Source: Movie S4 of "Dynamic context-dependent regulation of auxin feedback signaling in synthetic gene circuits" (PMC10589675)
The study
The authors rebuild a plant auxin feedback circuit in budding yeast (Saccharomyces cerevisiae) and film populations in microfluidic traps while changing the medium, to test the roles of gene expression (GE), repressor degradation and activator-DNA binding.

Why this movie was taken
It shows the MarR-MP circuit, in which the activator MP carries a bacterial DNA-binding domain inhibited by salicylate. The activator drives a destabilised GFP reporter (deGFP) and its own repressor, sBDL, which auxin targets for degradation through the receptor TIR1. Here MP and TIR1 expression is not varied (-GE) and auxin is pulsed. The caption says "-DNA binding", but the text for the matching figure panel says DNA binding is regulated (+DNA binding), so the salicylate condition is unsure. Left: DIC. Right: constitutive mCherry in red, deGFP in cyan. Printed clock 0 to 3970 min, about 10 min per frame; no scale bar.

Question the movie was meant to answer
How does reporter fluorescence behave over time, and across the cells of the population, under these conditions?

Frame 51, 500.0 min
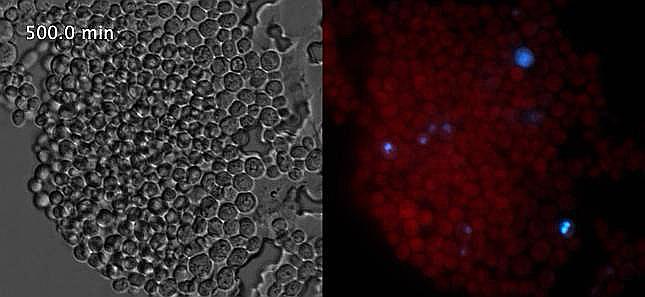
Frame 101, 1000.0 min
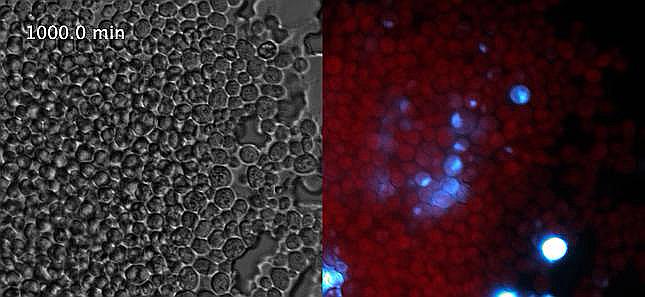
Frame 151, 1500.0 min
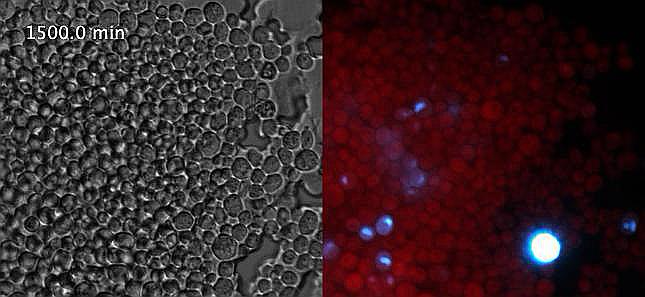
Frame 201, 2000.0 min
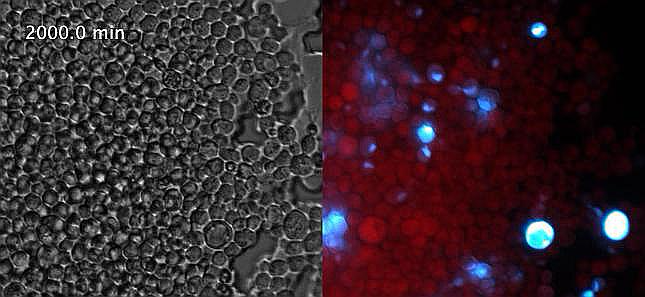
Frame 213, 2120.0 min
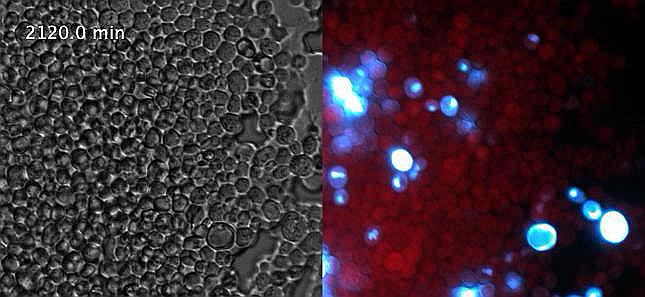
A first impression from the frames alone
Runaway reporter state coupled to cell enlargement, no visible budding and eventual failure. Frames: each cell goes from spots or partial deGFP to whole-cell saturation, is or becomes unusually large, is not seen budding, and later loses its signal. The marginal giant enlarges as it activates (1750-2000 min). Transient reporters elsewhere stay near normal size and fade. Inference: there may be two outcomes of activation, a reversible pulse and a locked-on state tied to cell-cycle arrest. Causality could run either way: excess free MP could be toxic by tying up transcription machinery, or an aged or arrested cell could concentrate MP, lose sBDL control or turn deGFP over poorly. The background describes no such link between circuit state and cell fate.

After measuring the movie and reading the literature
Giant glowing yeast cells swell, then die
Three of three large yeast cells followed at one colony edge glowed at full brightness for about 6 to 28 hours, grew to about 2.7 to 4 times the typical outlined area and then died, but three neighbouring large cells died without ever lighting up fully, so the glow is not shown to cause their fate.

Not tested, first: nothing here can show cause. No strain without MP was filmed, cell age was not marked, and the fluorescence is clipped.

What is seen is narrow but clear. Three of three locked-on cells that could be followed at the right margin of movie S4 became very large and died. The details change the reading.

Size and signal have no fixed order. Cell A was ordinary in size when its deGFP was a spot, saturated by about frame 83 at 257 px^2, and more than doubled to 572 by frame 187. The giant, B, was already about 500 px^2, against a margin median of 214, before it saturated, and its reporter had switched on, off and on again. The partner, P, made a reversible pulse (green 112, 220, 27) while growing from 257 to 350 px^2, and locked on only later. Pulse and lock are therefore not separate fates.

Signal loss is cell death rather than the circuit switching off. P and B turned granular in DIC as fluorescence collapsed, B between frames 365 and 366. A changed its DIC look at frames 197-199 and faded over about eight hours. The lit regions of A and B stayed single-lobed, by a measure that did register a merged neighbour, so sustained budding is unlikely; small buds could hide in the glare, and P could not be tested.

The coupling to circuit state is the weak part. Three large cells that never saturated, two of them dark, reached about 500-570 px^2 at the same margin and died with the same granular look. That meets the reader's refutation criterion in kind; all six cells were chosen by eye, so rates cannot be compared. Elsewhere the full sequence was not found: S5 has one enlarging lit cell that outlives the movie, S2 one probable death, and S3 two cells that fade without collapse.

The likeliest account is ageing or arrested mothers that keep growing and die, some with a saturated reporter. Size-linked senescence and erratic GAL1 expression before death are known. Lost dilution, multicopy plasmids and a proteasome-dependent reporter (a check, abstract only) could each raise deGFP. Reduced GAL1 induction in large cells, and the order seen in A, argue partly against.

The paper does not report this. Fig. 2F shows detrended population traces, and the SI says dead or non-growing individuals were discarded.

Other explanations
(1) Circuit state drives arrest, enlargement and death (free MP toxicity): about 10%. For: A saturates before most of its growth (1 of 3). Against: N1 and N2 enlarge and die dark; B and P were enlarged or enlarging before lock-on. Deciding control (no MP) not available.
(2) Plasmid copy-number or plasmid-loss outlier cells, independent of age: about 20%. For: multicopy episomal vectors and isolated bright cells in shared medium. Against: B and P switched on, off and on again, which a fixed genotype does not predict; it does not explain dark dying giants. Not testable here.
(3) Two discrete fates, a reversible pulse or a locked-on state: against, since P (measured) and B (by eye) did both in sequence.
(4) Imaging artefact for the core event: about 5%. Glare and clipping inflate fluorescent area, but DIC outlines independently show growth, and DIC texture changes at death while neighbours stay sharp.
(5) Stress on marginal cells from light, salicylate or auxin: about 10%, not testable.

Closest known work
Nearest opened: PMC6386581 (passages): old yeast grow large, and oversize alone impairs gene induction and shortens lifespan. Same: enlargement with terminal failure. Differs: GAL1 induction is weakened, no bright locked reporter.
PMC5613028 (passages opened): GAL1-promoter reporter in ageing mothers; in the last four generations noise and cycle duration rise, with altered morphology. Same: erratic expression near death. Differs: native promoter, no saturating circuit.
PMC8242030 (passages opened): the group's earlier MarR circuits, episomal plasmid, UbG76V-EGFP and the same discarding of dead cells; no giant cells in the passages read.
Not opened: PMC3868723 (abstract), cytosolic proteasome substrates stabilised in aged yeast; PMC5132237 (abstract opening), size and division time rise with age.
Left as new: only that three such cells in this synthetic auxin circuit saturate its reporter for hours before dying, two of them after flickering or a reversible pulse.

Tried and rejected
Fluorescent area as cell size: rejected, inflated by glare and clipping; DIC outlines used. Automatic tracks of A before f75, B before f185 and after about f330, and N1 before about f305 jumped to neighbours (overlays) and were not used. The automatic list of persistent saturated blobs mixes death, exit and merging, so it gives no death count. P as a daughter of B: adjacent from about f204, no budding event seen, not claimed. Death rates of locked versus unlocked large cells: not computed, since cells were chosen by eye and few. A claim in my first draft that lit giants are mCherry-poor was dropped: red is clipped in the white overlay while they are lit.

